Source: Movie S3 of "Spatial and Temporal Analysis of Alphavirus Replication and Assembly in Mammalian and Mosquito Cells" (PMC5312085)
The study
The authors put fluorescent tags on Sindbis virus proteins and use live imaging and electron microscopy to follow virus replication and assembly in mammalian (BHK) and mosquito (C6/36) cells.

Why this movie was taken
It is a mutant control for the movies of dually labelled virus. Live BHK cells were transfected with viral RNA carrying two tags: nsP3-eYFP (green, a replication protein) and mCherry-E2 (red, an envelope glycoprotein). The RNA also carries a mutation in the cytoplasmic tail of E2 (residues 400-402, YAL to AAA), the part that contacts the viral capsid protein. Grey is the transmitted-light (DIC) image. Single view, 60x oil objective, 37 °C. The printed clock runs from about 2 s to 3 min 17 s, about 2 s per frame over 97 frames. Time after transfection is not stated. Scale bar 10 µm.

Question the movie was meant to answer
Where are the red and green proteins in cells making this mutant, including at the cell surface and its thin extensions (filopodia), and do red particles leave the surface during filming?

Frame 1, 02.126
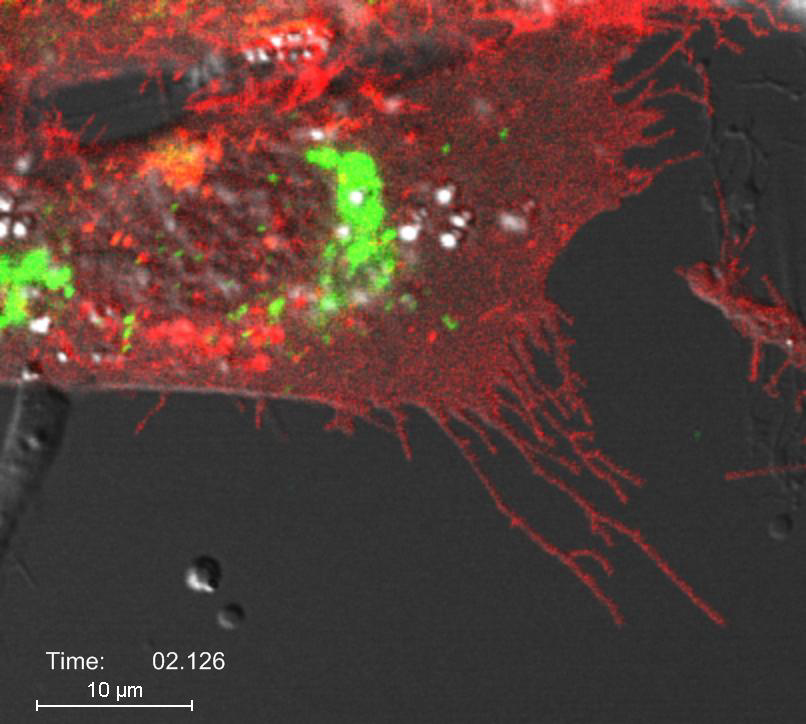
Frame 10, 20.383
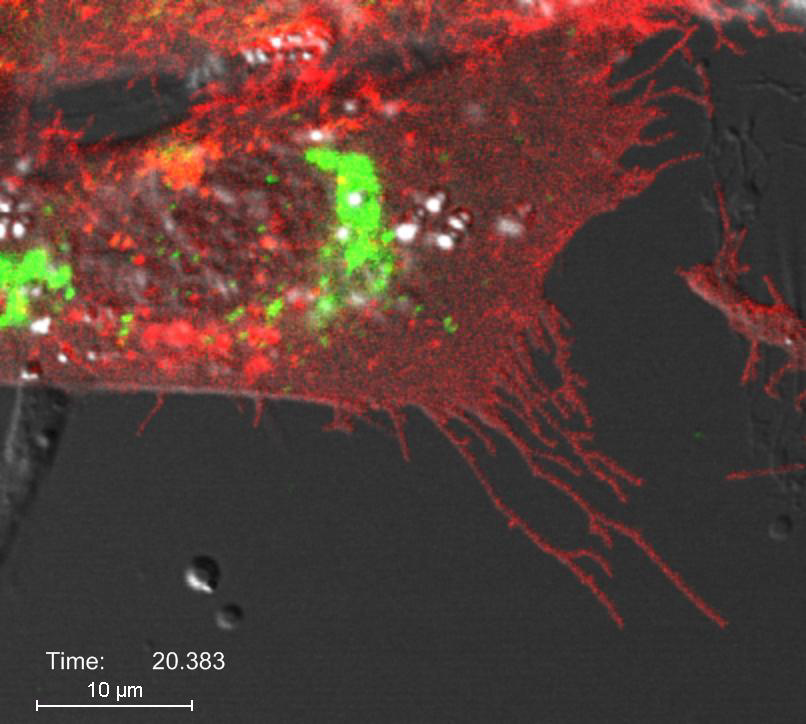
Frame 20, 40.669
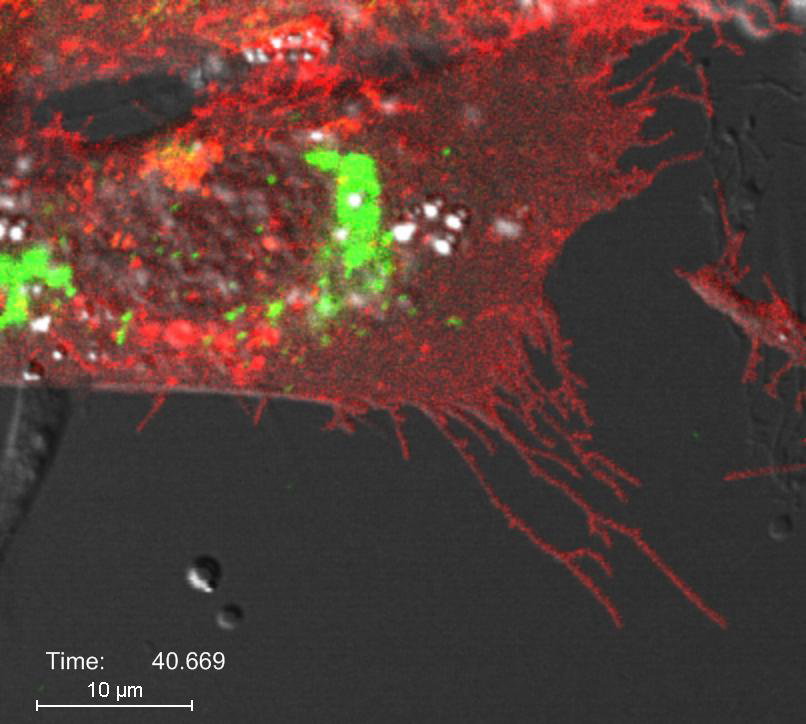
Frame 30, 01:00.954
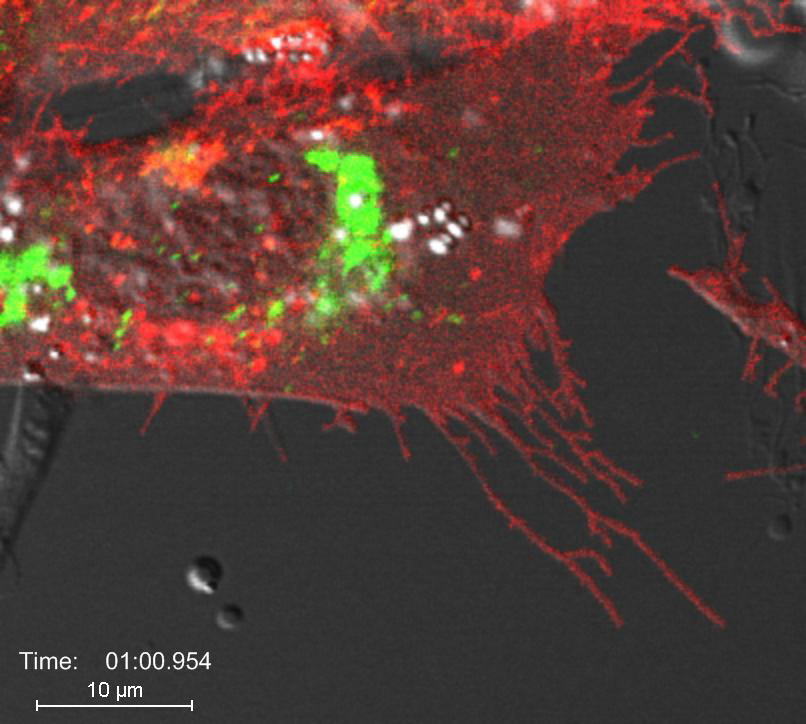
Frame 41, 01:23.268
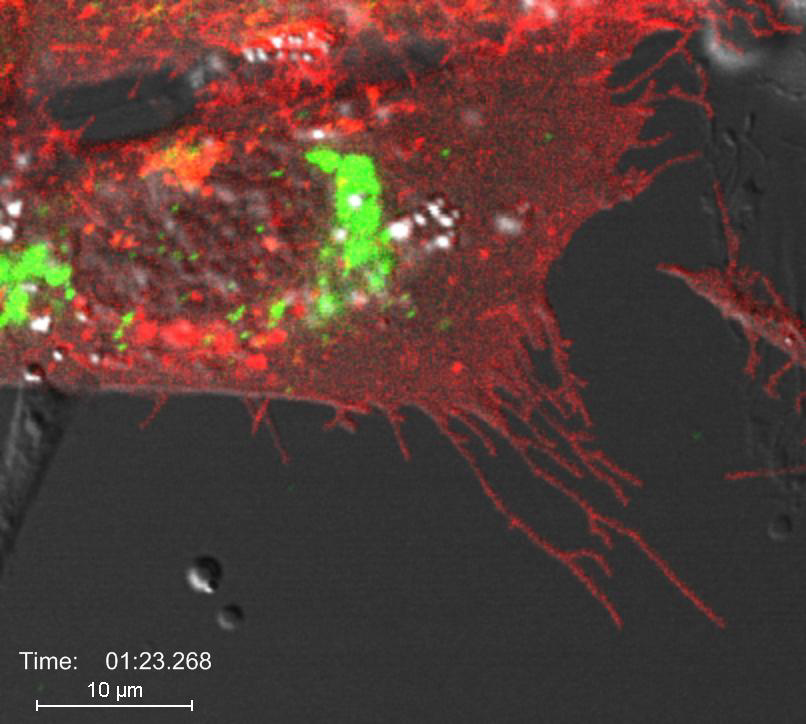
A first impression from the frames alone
Both nsP3 clumps hold fixed refractile granules, while granules just outside keep reshuffling in place. Seen: granules enclosed by or pressed against the nsP3 clumps (inside the larger clump, and at the lower edge of the opposite one) keep their positions for about 195 s. Granules a few µm outside each clump change arrangement repeatedly, yet their cluster stays in the same small zone and does not disperse. Recurrence at both clumps makes a chance association less likely. Inference: nsP3 material may trap lipid droplets or vesicles in a stiff phase, with a softer caged shell around it. Known: alphavirus nsP3 forms cytoplasmic assemblies with host proteins, but the granules' identity here is unknown.

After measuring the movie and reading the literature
Some granules sit still, others jostle in place
In one cell making a mutant virus, 4 of 6 bright granules within a micrometre of clumps of viral replication protein stayed still for three minutes against 1 of 10 farther out, but two beside the clumps moved, the pattern did not repeat in the one other testable movie, and whether the clumps hold the granules was not tested.

What was not tested comes first. This is one cell in one optical plane, without a granule stain, focal stack or bleaching, so the cause of stillness is untested.

What is seen: I tracked refractile granules through all 97 frames. The one inside the larger nsP3 clump wanders at most 0.24 µm in 195 s, one at that clump's nuclear edge 0.37 µm, one below the left clump 0.17 µm. Three granules a few µm to the right move 14-44 times more in mean-square terms, changing spacing by up to 1.3 µm while staying in the same small zone. Equally bright granules fall in both groups, so tracking is not the reason.

Within this cell, still granules are concentrated near the clumps: 4 of 6 within 1 µm, 1 of 10 farther away (Fisher p = 0.036). That leans towards the first reader, although I chose the cuts after seeing the data. Against it, two near granules move: one pressed on the larger clump travels 1.3 µm, and one in a pocket of the left clump shifts. Six of six granules in a row 6-7 µm away, apparently in the adjoining cell, are just as still; that cell has faint green, so it is not a clean negative. Only one granule is strictly enclosed, so 'both clumps hold granules' is wider than the evidence.

The one other testable movie, S1, does not repeat it. In neither infected cell does local nsP3 signal predict mobility (rho -0.02, n=27; 0.02, n=34). A pooled negative link among bright granules (rho -0.31, p = 0.006; 19) disappears within cells and rests on one packed group. In a nearby nsP3-negative cell 9 of 10 bright granules move modestly, so an nsP3 shell is not needed to explain jostling; but that cell lacks the full still-and-moving split, which counts against calling the split universal. S1's nsP3 is also less compact, so this is an imperfect test. My own alternative, that packing makes granules still, was not supported either (rho -0.17, p = 0.13).

I favour ordinary local tethering (about 60%) over a holding clump (about 25%). Confined motion of lipid droplets is established (31). The nearest paper opened shows chikungunya nsP3 granules without internal exchange (22); what is left as new is the mobility of an enclosed organelle, on one example. The source paper uses this movie only to show absent budding, and Fig. 7C shows the granules unremarked (14, 26, 28). Many enclosed granules in focal stacks would decide.

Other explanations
1) The nsP3 clump is stiff and holds enclosed granules. FOR: granule 0 still for 195 s in a clump that is itself still, weakly co-moving (correlations 0.46-0.51); 4/6 versus 1/10 in the main cell (34); chikungunya nsP3 granules show no internal exchange after bleaching (PMC6069192). AGAINST: strictly enclosed n = 1; granule 10 has a similar x-correlation (0.47) though it is not held; 2 of 6 near granules move; no within-cell link in S1 (35). About 25%.
2) A softer caged shell around the clump. FOR: granules 1-3 rearrange in place (27). AGAINST: 9 of 10 bright granules in an nsP3-negative cell of S1 also move, with modest displacement (median MSD 0.113 µm² at 20 s, 0.258 at 60 s), so no nsP3 shell is needed (19, 35). About 5%.
3) Common geography: granules and clumps near the nucleus are both more restrained, without nsP3 acting. FOR: granule 5 and most clump material are perinuclear. AGAINST: not measured separately. About 10%, overlapping the best explanation.
4) Overlap in projection: granule 0 lies above or below the clump. Neither supported nor excluded: single plane, and near-white pixels (238-254) hide whether green is displaced (21). Compatible with several of the above.
5) Tracking or saturation artefact. AGAINST: equally bright granules 1-3 were tracked moving by the same code (4). Under 3%.

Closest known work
Nearest: PMC6069192 (opened, passages): chikungunya nsP3 granules are static or motile, and FRAP shows no internal exchange. Same: stable nsP3 assemblies. Differs: another virus, nsP3 itself bleached, no enclosed organelle tracked. Left as new: only the mobility of organelles in or beside nsP3 clumps, on one enclosed granule.
PMC5515888 (opened, passages): chikungunya nsP3 lies near lipid droplets without coating them, in fixed HuH-7 cells. No mobility.
PMC8122965 (opened, passages): states that lipid droplets show confined motion around a tether and directed runs; tracked with a dsRNA mimic and virus infection. Confined jostling is ordinary. No nsP3.
PMC8394768 and PMC6594655: search abstracts only; endosomes that jiggle in place, and G3BP clustering alphavirus replication complexes.

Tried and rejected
Pooled distance-mobility correlation (12): rejected as a test because it mixed two cells and debris; the within-cell version leans the other way (34). Packing as the cause of stillness: not supported (35). Pooled S1 bright-granule correlation: disappears within cells (35). S4 neighbours as controls: detections dominated by overlay graphics (19). Region-registration of debris: a 13 px jump not matched by tracked debris or other regions, not used (5, 12). Green displacement at the enclosed granule: unreadable (21). Pull towards the clump: granule 10 goes inwards, 2 and 62 do not (27).

